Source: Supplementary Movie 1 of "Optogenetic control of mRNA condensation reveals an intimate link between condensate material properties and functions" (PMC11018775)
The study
The authors express engineered, light-responsive RNA-binding proteins in living cells and use blue light to ask how the physical state of these proteins relates to what happens to the mRNAs they bind.

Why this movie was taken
It is part of the basic description of the construct, optoMCP-FUS. This joins a tandem MS2 coat protein (binds MBS RNA stem-loops), the light-sensitive domain Cry2PHR, mCherry, and the N-terminal disordered region of FUS (residues 1-214). The cell is an immortalised mouse embryonic fibroblast with 24 MBS loops in the 3' untranslated region of its own β-actin gene. Red is mCherry, so it shows where optoMCP-FUS is; mRNA is not labelled separately. Single panel, live confocal imaging (60x oil objective). The cell was exposed to blue light and imaged every 2 s; the printed clock runs from 0 to 78 sec over 40 frames. No scale bar is visible in the frames supplied.

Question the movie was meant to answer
Does the distribution of optoMCP-FUS in the cell change during blue light exposure, and if so how, where and how fast?

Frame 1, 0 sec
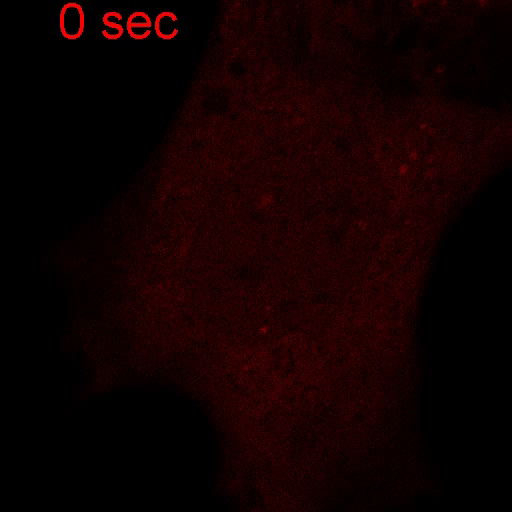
This fibroblast carries a protein whose self-association can be switched on by light, and at the start of blue light exposure that protein is still mostly dispersed. In optoMCP-FUS, the tandem MS2 coat protein grips the MBS stem-loops in β-actin mRNA, and 24 loops let one transcript gather many copies. From other work, blue light excites the flavin in Cry2PHR within seconds or less and drives it to oligomerise. Clustering raises the local valency of the FUS disordered region, whose tyrosine-rich segments attract one another weakly, so that above a threshold concentration the protein can condense. The experiment asks whether, where and how fast that happens here.

At 0 sec, mCherry reports dim, nearly even protein through the cell body and its extensions, as expected for mainly soluble molecules below that threshold. Small dark gaps are probably vesicles or other organelles that exclude it. A few faint puncta already exist, including one near the middle of the cell and a small group toward one flank; they could be pre-formed clusters, protein concentrated on RNA, or mCherry accumulated in lysosomes, and with mRNA unlabelled I cannot tell which. The nuclear boundary is not clear, so I cannot yet assign protein to nucleus or cytoplasm. These sparse puncta are the baseline for judging any light response.

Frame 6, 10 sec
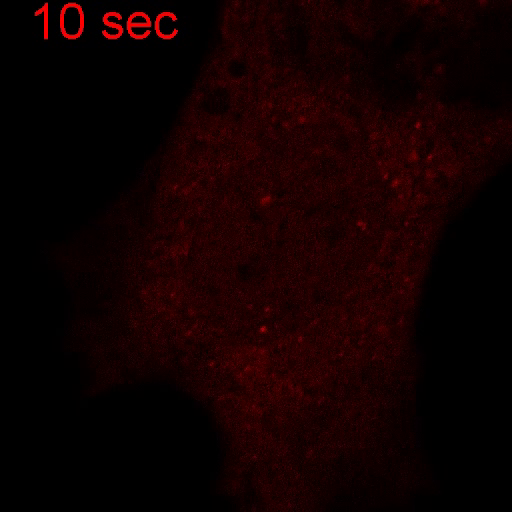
OptoMCP-FUS has begun to condense, within 10 s of blue light and mostly in the cytoplasm. For the first 4 s the dispersed protein changes little and no new puncta appear, although a few existing spots near the middle of the cell already brighten slightly. By 8 to 10 s many small new puncta dot the cytoplasm, densest on the flank that already held a group. This lag fits Cry2PHR oligomers building up until FUS-domain contacts can hold clusters together. The movie cannot separate the two contributions, but in other cells mCherry-CRY2PHR alone formed few clusters (PMC5482817), so the FUS region or RNA binding probably helps. Much of the protein is still dispersed.

The new puncta surround a smoother central oval, probably the nucleus, whose outline was unclear at 0 sec. Few new puncta form inside it, perhaps because soluble protein is less available there: before clustering the oval was somewhat dimmer than the cytoplasm around it. The few early spots within or at the edge of the oval stay put as they brighten, while flank puncta shift between frames. Fixed nuclear spots could be β-actin transcription sites, where nascent MBS RNAs gather the coat protein, but without an RNA or DNA label that is a guess.

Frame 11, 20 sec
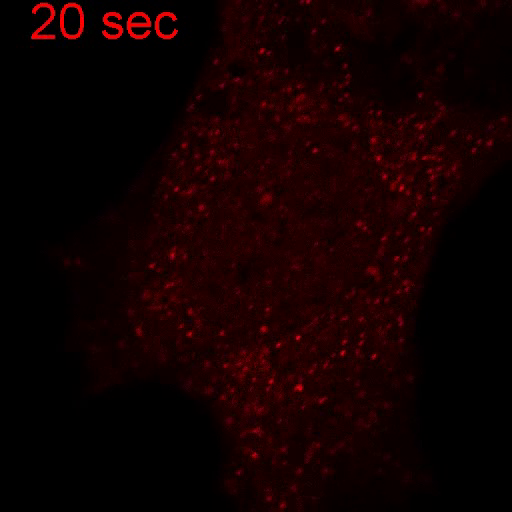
Condensation has spread through the cytoplasm, and optoMCP-FUS is moving out of the soluble pool into hundreds of small clusters. New puncta keep appearing from 12 to 16 s on all sides of the nucleus and into the thicker extensions, then mostly brighten through 20 s. Meanwhile the haze between them fades, most clearly in the cytoplasm. The cell's total mCherry signal stays nearly constant as this happens, so recruitment of dispersed protein explains the fading better than bleaching does. Many puncta brighten almost where they first appeared, including a row beside the nucleus, so they probably grow mainly by capturing nearby molecules, with no clear fusion yet. Nucleation at so many separate sites suggests that activated protein crossed its threshold across most of the cytoplasm within a few seconds, although the dim, thin margins still hold very few puncta; β-actin mRNAs could act as seeds, but unlabelled RNA leaves this open.

The probable nucleus stays comparatively smooth and is only beginning to gain faint spots by 20 s. Its early central spot holds position and grows little in this interval, so it behaves unlike the new cytoplasmic clusters, although its identity remains unknown.

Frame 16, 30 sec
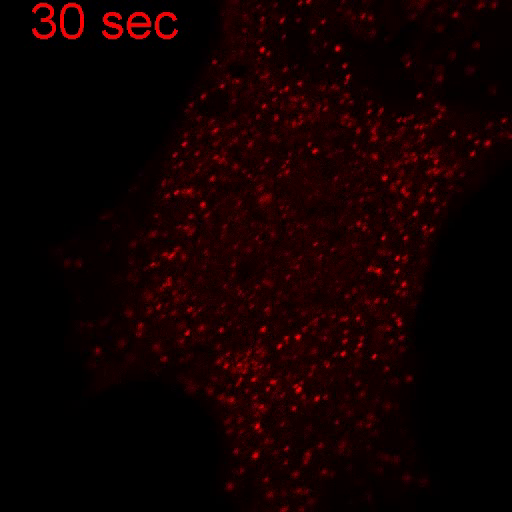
OptoMCP-FUS is still leaving the soluble pool, and condensation now reaches regions that lagged. Dim, thin parts of the cell that held few puncta at 20 s, such as the side extension and outer margins, gain distinct ones by 24 to 30 s. Less protein per volume there would probably take longer to reach threshold, though dim clusters are also harder to see early. Between the cytoplasmic puncta the haze thins further as they sharpen.

Fine, faint spots also multiply over the probable nucleus from about 20 to 24 s, smaller in signal than those around it; detectable ones rise from about 30 at 20 s to about 80 by 26 to 30 s. The haze there thins while the region's total signal stays steady. Protein therefore seems to condense in place rather than leave, which favours clusters inside the nucleus over ones in thin cytoplasm above or below it, although one optical section cannot settle this. The early central spot remains in place and brightens slightly.

Many cytoplasmic puncta keep their positions for the whole 10 s, and close neighbours stay separate. This supports growth by local capture, with movement probably limited by crowding or tethering, rather than by fusion.

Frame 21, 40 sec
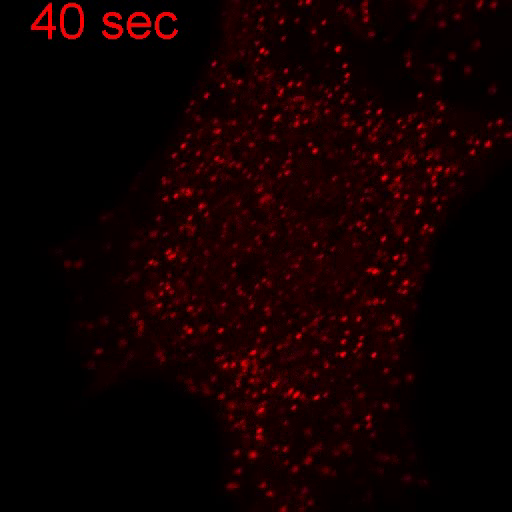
Condensation is slowing: optoMCP-FUS adds few clearly new cytoplasmic clusters in this interval, while existing ones still gain roughly a sixth in brightness. The haze between them thins only slightly more, and the cell's total mCherry signal holds steady, so the free, activated pool is probably approaching the level at which clusters stop gaining much protein.

Over the probable nucleus, condensation still runs behind the cytoplasm: the fine spots persist, grow brighter and become more distinct, so they are real clusters. The early central spot stays put and brightens modestly too, so it can still take up protein.

Mobility differs between regions. Puncta near the cell's right-hand margin and in the side extension hold their arrangement, whereas those in the crowded flank shift every 2 s. There, a tight bright group at 32 to 34 s becomes a short row of separate puncta by 38 to 40 s. Contact without lasting fusion would suit small clusters that are tethered or slow to coalesce, but passing at different depths would look similar.

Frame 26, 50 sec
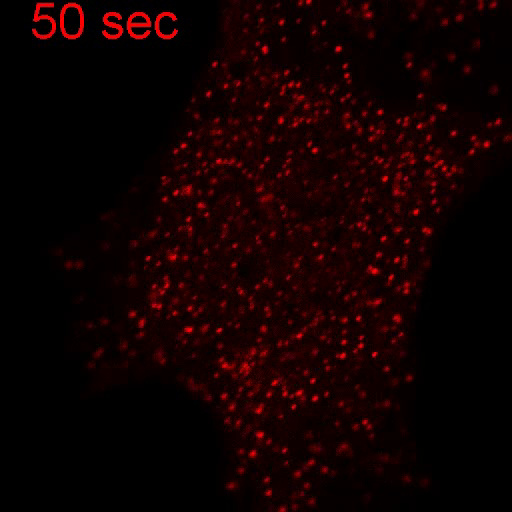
OptoMCP-FUS is settling toward a plateau in the cytoplasm, where most of it that will condense at this light dose has probably done so. Cluster number barely changes there from 40 to 50 s, and brightness rises only a little as the remaining haze thins. Over the probable nucleus, condensation lags and is still under way: the fine spots gain contrast and some new ones become distinct while the haze there keeps falling.

The clusters now mainly rearrange. A pair in the side extension stays two separate puncta throughout, and a small group near the right-hand margin keeps its pattern. In the flank, a tight row loosens into spaced puncta by about 48 to 50 s. Lower on the same flank, near the cell margin, neighbouring puncta close up from about 42 s, and two of them touch by 48 to 50 s as a single elongated body, a possible start of fusion. Clusters also persist in short chains beside the probable nucleus, including an arc along its upper edge. Cytoskeleton, membranes or bound mRNA could hold them there, but none of these is labelled.

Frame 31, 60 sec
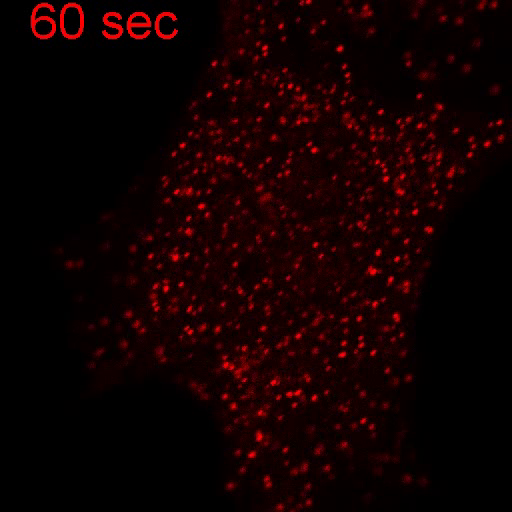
OptoMCP-FUS stays near its plateau in the cytoplasm under continued blue light, with no wave of new clusters and only a slow rise in brightness as the haze thins a little further. Over the probable nucleus the fine spots still gain contrast, so condensation there is finishing later than in the cytoplasm.

At least one contact now looks like fusion. The two flank puncta that touched by 50 s become one bright, nearly round spot by 54 to 56 s, and it is still single at 60 s. Rounding within about 6 s of contact would suit clusters with some fluidity, although the spot is near the resolution limit and tight stacking could look similar.

Other contacts do not resolve this way. In the crowded flank a tight group loosens at 56 to 58 s and closes again by 60 s, and the row that had spread out packs into a short elongated body. In the lower cell, a few puncta draw into a close row from about 52 s but remain distinguishable at 60 s, and the pair in the side extension stays apart. Even the arc beside the probable nucleus loosens slightly, so its clusters are not rigidly fixed. Fusion is therefore possible but uncommon, perhaps because tethering, bound RNA or Cry2 oligomers hinder it.

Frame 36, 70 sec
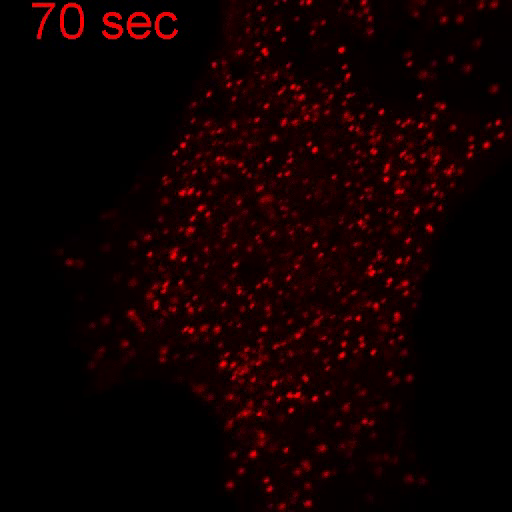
OptoMCP-FUS remains close to its plateau after 70 s of blue light: cluster number holds or dips slightly, brightness creeps up, and the haze still thins a little, both in the cytoplasm and over the probable nucleus, where the early central spot sits in place at steady brightness.

The informative part is what neighbouring clusters do, and they do not all behave alike. The flank spot that formed from two puncta stays single and grows brighter, so that merger has lasted more than 10 s. By contrast, the close row noted at 60 s stays tightly packed to 70 s and does not round up into one body. In the side extension, a few separate puncta draw into a short rod by about 66 to 70 s, while the older pair there stays distinct. Liquid droplets this small would be expected to relax into a sphere within seconds of touching, so the row suggests neighbours that are tethered, stiff or not truly in contact; the puncta are near the resolution limit, and the rod is too recent to judge.

A long oblique file of puncta below the probable nucleus also keeps its line, and a shorter one forms near the cell margin from about 64 to 66 s. Clusters probably follow cytoskeletal fibres or membranes there, but neither is labelled.

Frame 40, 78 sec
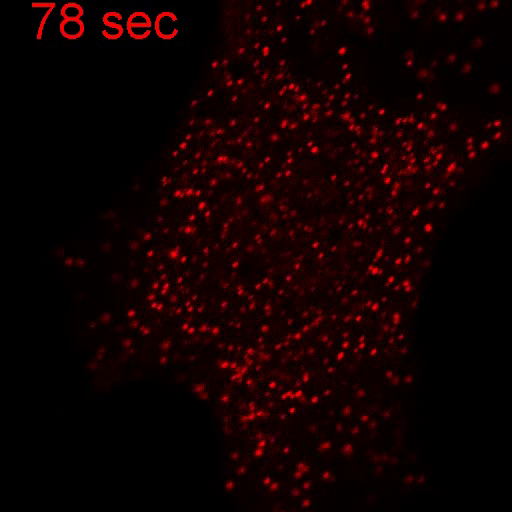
OptoMCP-FUS ends the movie near its plateau: from 70 to 78 s, cluster number and brightness show at most a slight drift, and the fine spots over the probable nucleus persist alongside the early central spot.

The short rod in the side extension has come apart into distinct puncta by 78 s, so it was a passing encounter or overlap. The merged flank spot, in contrast, is still single and nearly round more than 20 s after its parts joined. The packed row below the probable nucleus and the oblique file above it still hold their lines, which fits tethering to a shared structure, probably cytoskeleton or membrane.

Overall, dispersed protein condensed first in the cytoplasm, with new clusters from about 6 to 8 s and half of the change reached by about 24 s. Thinner regions and the probable nucleus followed, the nucleus about 12 s behind at its half-way point. Total mCherry signal changed by only about 2%, so protein was redistributed rather than gained or lost. From 40 s the cytoplasm lost roughly a tenth of its distinct clusters while the remaining ones brightened by about a quarter, a hint of slow coarsening together with late capture. Without a dark control or a light-off period, the movie alone cannot prove light dependence or reversibility, and it cannot show whether β-actin mRNA enters the clusters.

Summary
OptoMCP-FUS couples an RNA-binding coat protein to a light-driven oligomeriser and the sticky FUS disordered region, so blue light should push dispersed protein past its threshold for condensation. At 0 sec, mCherry reports mostly dispersed protein with a few pre-existing puncta. In the first 4 s only some of those puncta brighten, slightly. By 8 to 10 s many new ones appear in the cytoplasm, and by 20 s there are hundreds around a smoother oval, probably the nucleus. The haze between them thins while the cell's total signal stays within about 2%, so clusters recruit the soluble pool. Between 20 and 30 s, dimmer, thinner regions gain puncta and fine spots multiply over the probable nucleus. The cytoplasm slows by 40 s and is near plateau from about 50 s; the probable nucleus keeps condensing to about 60 s. Clusters then jostle, line up and separate. At least one flank pair appears to fuse, joining at about 50 s and staying single to 78 s, but most neighbours do not, probably because tethering, crowding or stiff material limits fusion.

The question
Yes: optoMCP-FUS changes from mostly dispersed to clustered during blue light exposure. Clustering starts within 6 to 10 s, first and most strongly in the cytoplasm, where half the change is reached by about 24 s. The probable nucleus reaches its half-way point at about 36 s and ends with clusters about as densely spaced as those in the cytoplasm, but dimmer. The frames at 0, 20 and 40 sec show the change; those at 60 and 78 sec show it persisting under light. The movie answers how fast clearly and where only partly, because there is no nuclear marker or z-stack. It shows one field without a dark control or light-off period. In the paper's Supplementary Movie 2, which shows the same cell during deactivation, nearly all these clusters dissolve and the haze returns, which supports reversibility and dependence on light. mRNA recruitment is not tested here.

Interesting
First, the dim side extension and the dim region at the upper right gain puncta late, and by 60 to 78 sec these are less than half as dense as elsewhere and about a third broader. Less available protein may nucleate fewer clusters that each grow larger, though defocus could also broaden them. I am fairly sure of the delay and the sparseness, unsure of true size. Z-stacks across cells of different expression levels would test this.

Second, some puncta hold files, such as the oblique one below the probable nucleus, visible from 20 to 78 sec. Cytoskeleton or membranes may tether clusters and limit coarsening. The alignment is moderately certain, the cause a guess. Label microtubules, actin and ER, depolymerise each filament system, and compare a construct without MS2 coat protein.

Third, the early central spot stays in place but roughly doubles in brightness, mostly in the first 12 s with slower growth to about 40 s, before new spots become common around it. In Supplementary Movie 2 it remains after most clusters dissolve, so it does not need light to exist but probably takes up activated protein. It could be a β-actin transcription site, another nuclear body or an older aggregate; confidence is low. Intron FISH, a DNA stain and cells lacking MBS would distinguish these.

